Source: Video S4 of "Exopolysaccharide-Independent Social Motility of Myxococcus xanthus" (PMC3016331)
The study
The authors examine how the rod-shaped soil bacterium M. xanthus moves on different surfaces, and what type IV pili (surface filaments that extend and retract) and exopolysaccharide (EPS) contribute. They film wild-type and mutant cells under a viscous 1% methylcellulose overlay.

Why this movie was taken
It is one of a pair with chitosan, on uncoated (Video S3) and blocked (this file) polystyrene. The cells are strain SW504 (ΔdifA), which has pili but lacks EPS; its other motility system (A motility) is intact. The polystyrene was pre-coated with SuperBlock. Cells were mixed with an insoluble chitosan suspension (1 mg/ml) before the MOPS-buffered methylcellulose was added. Single panel, greyscale transmitted light, no fluorescent marker, 60x objective, 32 °C. The dark rods are bacteria; the large bright mass at the bottom is presumably a chitosan granule, but is not labelled. Images were taken every 10 s and exported at 5 frames/s (50x real time); the file contains repeated frames. No clock or scale bar is visible.

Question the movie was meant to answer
What do the cells do on a blocked surface when chitosan is present, and does their behaviour depend on their position relative to it?

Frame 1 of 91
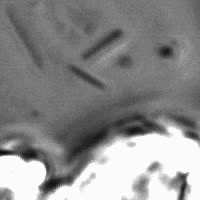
These rods are *Myxococcus xanthus*, a soil bacterium with two motility systems. In A motility, envelope-spanning motor complexes grip the substrate and drive the cell along it. In S motility, type IV pili extend from a cell pole, attach and retract, pulling the cell pole-first. Other work indicates that EPS provides an anchor for the pili and triggers their retraction, and that the pilin also binds chitosan, an amine-rich polysaccharide (PMC12691611). SW504 separates these roles: without DifA, a chemoreceptor-like protein needed for EPS production, it has pili but lacks their usual partner. SuperBlock should weaken binding to the polystyrene, so the experiment asks whether chitosan gives the pili something to pull on, and whether only nearby cells benefit. A motility is genetically intact, but others report that it is not active under 1% methylcellulose, where pili drive single-cell movement (PMC4731782), so it is a weak alternative here.

At the start, the cells are scattered and unaligned. Two well-defined rods lie roughly flat between the surface and the presumed chitosan granule, while a fainter, longer one is probably at another depth. Two compact dark spots are probably cells seen end-on, upright and perhaps held by one pole, although debris is possible. Dark material along the granule's edge may include attached cells, but its optical fringes hide them. Pili are too thin to see here, and one frame cannot show who is moving.

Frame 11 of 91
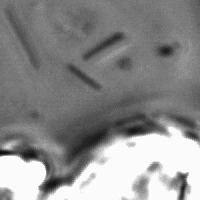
The free cells are not travelling. They swing slightly in place, so neither motility system is producing net displacement out on the blocked surface. The two well-defined rods each turn by about five degrees while one pole stays nearly where it was. The fainter, longer rod turns about three degrees, and all three go the same way. They actually turn slightly farther early in the interval, then all swing back by one or two degrees in the last image step.

A fixed pole with a swinging body suggests a weak one-ended hold, perhaps by pili, but the pili are unseen. Thermal motion or slow flow in the methylcellulose could also turn a loosely held rod this little, and the shared turn and shared return make gentle, unsteady flow a real candidate. A cell driven by its motors would be expected to advance along its long axis, which none of these clearly does.

At the granule's edge, one dark strip now has a clearer rod outline, supporting the idea that cells lie against the presumed chitosan. Whether that cell is moving cannot yet be judged.

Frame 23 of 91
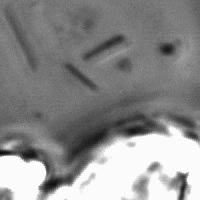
The free cells keep jostling in place without travelling, so the blocked surface still supports no sustained motility. The two well-defined rods each rotate by about three degrees in the same sense, while the fainter long one goes out and back and ends less than two degrees from where it began. The upper rod again pivots about one pole. The rod nearer the granule also slips by less than a tenth of its length, mostly along its axis and away from the presumed chitosan, so its pole is not firmly held, which weakens the one-ended hold suggested earlier for that cell.

That rod, the compact spot and a small speck near the granule shift in different directions, which argues against one uniform flow. Gentle shear in the methylcellulose or thermal jostling of loosely held cells probably explains this better than pilus pulling, though a weak pull is not excluded.

The presumed cells against the granule keep their positions. They may be held more firmly there, perhaps by pili binding chitosan, but contact has not visibly set them moving.

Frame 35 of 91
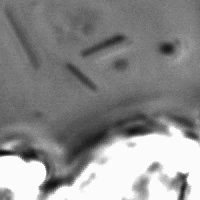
The free cells still make no sustained headway, and their turns are now out of step, as expected if each loosely held rod moves independently. The upper rod keeps one pole nearly still while the other sweeps sideways, turning the body by about five degrees, almost all in the last image step. The pole that sweeps is the one that had stayed nearly fixed before, so its pivot has switched ends and no single pole is steadily anchored. The long, fainter rod turns about three degrees in the opposite sense earlier on and then partly returns, while the rod nearest the granule barely changes. This weakens my earlier suggestion of gentle shear, since shared flow should not so readily give opposite turns at different times.

Thermal wobble of loosely held rods is probably enough to explain this, and the switch of pivot also weakens the idea of a lasting one-ended tether for the upper rod. A brief pilus tug could still cause its late swing, but neither pulling nor gliding carries it along its axis. The fainter compact spot drifts slightly, while the darker one barely moves, so their attachment may differ. The presumed granule-bound cells remain in place, still suggesting retention without visible motility.

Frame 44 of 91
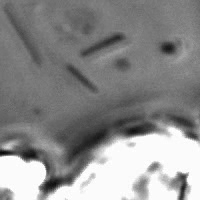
The first clear change among the presumed chitosan-associated cells comes now, while the free cells still only wobble. Along the granule's crest, a dark strip that had bent over into a downward arm loses that arm early in the interval, leaving a shorter, straighter outline. By the end, the darker strip beneath it reaches farther along the granule, and a small dark patch appears beside the neighbouring rod. At least one cell has probably slid, pivoted or tilted against the chitosan, so my earlier reading of retention without visible motility no longer covers every cell there.

Pili binding chitosan and retracting in short pulls could produce such stepwise repositioning, but A motility along the granule or passive slipping could too, and the granule's fringes could exaggerate a slight tilt. Away from it, the long rod swings about three degrees around one pole and the two well-defined rods barely shift, consistent with loose holding and no propulsion. That contrast is the first hint that position relative to chitosan matters.

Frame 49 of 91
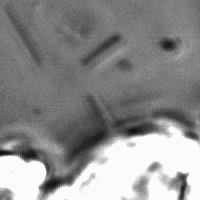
The rod nearest the presumed chitosan has probably been pulled to it pole-first. After barely moving, it vanishes from its old place in a single image step, and a rod of similar length appears about one cell length nearer, turned some 20 degrees, with its leading pole at the granule's dark edge. It is probably the same cell, though the transit was not captured.

Such a sudden move, aligned with the cell's new axis, fits a pilus attaching to chitosan and retracting, which would let the granule stand in for the missing EPS. A motility is typically only a few micrometres per minute, too slow for this at one image per 10 s. Bulk flow fits poorly, because the long rod stays put and the darker spot shifts slightly away from the granule.

The upper rod pivots about 12 degrees, its near pole swinging toward the granule, perhaps pulled itself or dragged by its neighbour's wake. On the granule, the small patch and adjacent rod now form one longer arc, so a cell there has probably shifted too.

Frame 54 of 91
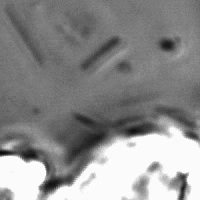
The cell that reached the presumed chitosan is still held there, and its body now swings around toward the granule. Its granule-side pole stays nearly where it was, while the free pole sweeps through roughly 40 degrees within one 10 s image step, bringing the rod closer to lying along the edge. Because that pole stays put through so large a turn, attachment is more likely than chance drift.

The free long rod turns only a couple of degrees meanwhile, so thermal wobble alone explains the swing poorly. Pili retracting at an angle to the cell's axis, or releasing one of several anchors, could swing the body this way. There is no slide along the granule that would point to A motility.

The longer arc farther along the granule separates into two overlapping strips, probably neighbouring cells shifting apart. The upper rod turns only about three degrees more but slips obliquely toward the granule by nearly a tenth of its length, with its granule-facing pole leading. It continues the previous step's shift in the same direction, so a weak pull is possible, though the movement is small enough to be drift.

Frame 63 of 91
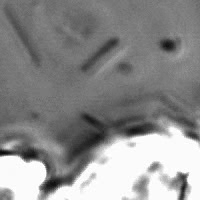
The cell held at the presumed chitosan now draws closer to it. Its free pole moves mostly along the body axis by roughly a quarter of the visible length, nearly all in the first image step, while the body swings some 7 to 9 degrees away from the granule's edge; then it nearly stops. A short pilus retraction could do this. A motility gripping the granule is less likely, because others find it inactive under 1% methylcellulose (PMC4731782), and a tilt could contribute, since the attached pole is obscured. The earlier turn toward lying along the edge has partly reversed.

Farther along the crest, a granule-associated cell probably swings partly away. In the last image step the outer part of its dark strip disappears, and a fainter strip appears just outside it. A failed anchor or released pilus would allow this, so contact appears reversible.

The upper rod and long rod still only wobble. Larger, stepwise movements therefore remain concentrated near the granule, but not all are directed toward it.

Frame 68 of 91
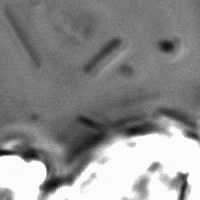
The cell farther along the crest swings back against the presumed chitosan, so its departure was a brief partial detachment and it was never lost from the granule. The faint strip outside the edge disappears in the last image step and a dark, continuous rod outline reappears, turned roughly 15 degrees toward the granule, while its far end stays about where it was. One pole is probably anchored while the other comes free and returns. A pilus rebinding and retracting would pull it in this fast, but thermal swinging of a tethered rod or a tilt in depth could look the same, so release and recapture by pili is only one reading.

In the same step, the cell that had been drawn in earlier turns several degrees closer to lying along the edge, its granule-side pole still held, so that turn has resumed modestly.

The upper rod slips by less than a tenth of its length and the long rod barely moves, consistent with wobble and no sustained propulsion away from chitosan.

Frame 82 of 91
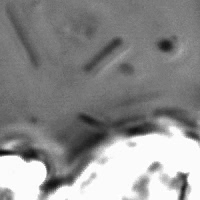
The cell drawn to the presumed chitosan is held by one pole but is not locked into an orientation. Its free pole swings outward, turning the body by about 25 degrees in one 10 s image step, then returns to its starting angle in the next and stays there, while its granule-side pole remains nearly in place. This supports a flexible polar tether, perhaps one or more pili bound to chitosan. Unequal retraction or release of pili could drive the swing both ways, but a passively wobbling tethered rod could also do it. This reversal weakens my earlier reading of the large inward swing as an active pull, though not the case for attachment.

Farther along the crest, the straight outline becomes a flatter, fainter arch and stays that way. That cell may have flexed or tilted, or separated slightly from an overlapping neighbour.

The long rod pivots only about three degrees and the upper rod ends almost where it began. Cells near chitosan remain the more mobile ones, but here they reorient without clear travel, and A-motility gliding is not evident.

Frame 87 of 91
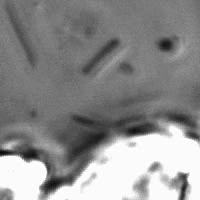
The cell tethered to the presumed chitosan partly backs out without letting go. Its free pole shifts outward by roughly a quarter of the visible length in the first image step, then holds that position while the rod continues to turn slightly, about 5 to 10 degrees overall toward lying along the granule. The granule-side end still meets the dark edge. Slackening or release of some pili while others hold could allow this, as could a tilt into the focal plane; a short A-motility reversal is a weaker option. The earlier draw-in may therefore have been a reversible shift on a loose tether, so it is weaker evidence for pilus pulling than I suggested.

Farther along the crest, the near end of the arched cell fades while its far part darkens, mostly late in the interval. That cell has probably tilted or slid along the granule.

The long rod turns about two degrees and the upper rod slips by about a twentieth of its length, mostly along its axis. The long rod also shifts by about a twentieth of its length, so such small axial slips occur without chitosan contact, and the cells away from chitosan still show no sustained propulsion.

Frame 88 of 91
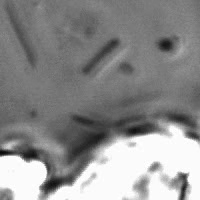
No cell visibly changes here: the tethered cell keeps its angle with its inner end at the dark edge of the presumed chitosan, the arched cell farther along the crest stays as it was, and the upper and long rods hold position. Even the slight wobble of the free cells is absent, so this is probably one of the file's repeated images, with little or no real time passing. The stillness therefore cannot be read as a pause in pilus activity, firmer attachment or a stall of A motility.

The comparison so far stands: cells at the granule make the larger, stepwise and partly reversible movements, while those away from it only wobble. Pili binding chitosan remain a plausible cause, but this interval neither strengthens nor weakens that reading.

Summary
SW504 keeps pili but lacks the EPS that normally anchors them, so on blocked polystyrene its cells have little to pull on; its A motility is genetically intact but reported inactive under 1% methylcellulose (PMC4731782). The 91 frames hold only 20 different images 10 s apart, so the movie spans about 3 min. In frames 1–44, free cells wobble or pivot, usually by a few degrees per image, without travelling, while cells along the presumed chitosan mostly stay put, until one on the crest shifts in frames 35–44. Between frames 44 and 49, the nearest free rod jumps about a cell length in one image step and reaches the granule pole-first. Pilus attachment and retraction probably caused this, though pili are invisible. It stays attached by that pole to the end, swinging roughly 40 degrees by frame 54, drawing in by frame 63, swinging about 25 degrees out and back by frame 82, and partly backing out by frame 87. Another crest cell swings off and back (frames 54–68). Distant cells never glide.

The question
Partly answered. On the blocked surface, free cells wobble without sustained travel, whereas cells near or touching the presumed chitosan make larger, stepwise movements. Frames 1–35 show the idle free cells, frames 44–49 the capture, and frames 54–87 the later swings and shifts at the granule. Behaviour therefore does appear to depend on position, but proximity alone is not enough at every moment: the captured cell waited about 100 s. In the companion movie of the same strain on blocked polystyrene without chitosan (Video S2), only about 0.2% of roughly 1,200 tracked 10 s steps exceed half a cell length, so the capture step is unusual for that surface. Still, only one cell was captured, its transit was not recorded, and later movements were partly reversible, so passive tethering could explain them. There is no pilus-free control with chitosan, and the granule is unlabelled. The movie supports chitosan-dependent pilus pulling without proving it.

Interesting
1. The captured cell waits, then crosses about a cell length in one step. A long pilus may have found chitosan by chance and retracted. I am moderately confident in the capture, less in the cause. Imaging labelled pili at several frames per second, alongside *pilA* (no pili) and *pilT* (no retraction) mutants, would test it.

2. The captured cell stays held by one pole while its body swings both ways and shifts in and out. Its anchor may be a few flexible pili that slacken or release individually. Attachment is fairly secure; active swinging is uncertain. Tracking angles with and without *pilT*, or after de-energising cells, would separate retraction from thermal motion.

3. The upper rod turned about 15 degrees and moved toward the granule around the capture (frames 44–54), its centre shifting by nearly a fifth of its length and its granule-facing pole by nearly a third, and it kept the new position. Its 12-degree turn in the capture step is uncommon without chitosan, where under 2% of steps turn that far. Its neighbour's wake, a pilus link between the cells, or its own weak pull could explain this. Confidence is low from one coincidence. Faster imaging of many cell pairs at varied spacing, with labelled pili, would test it.

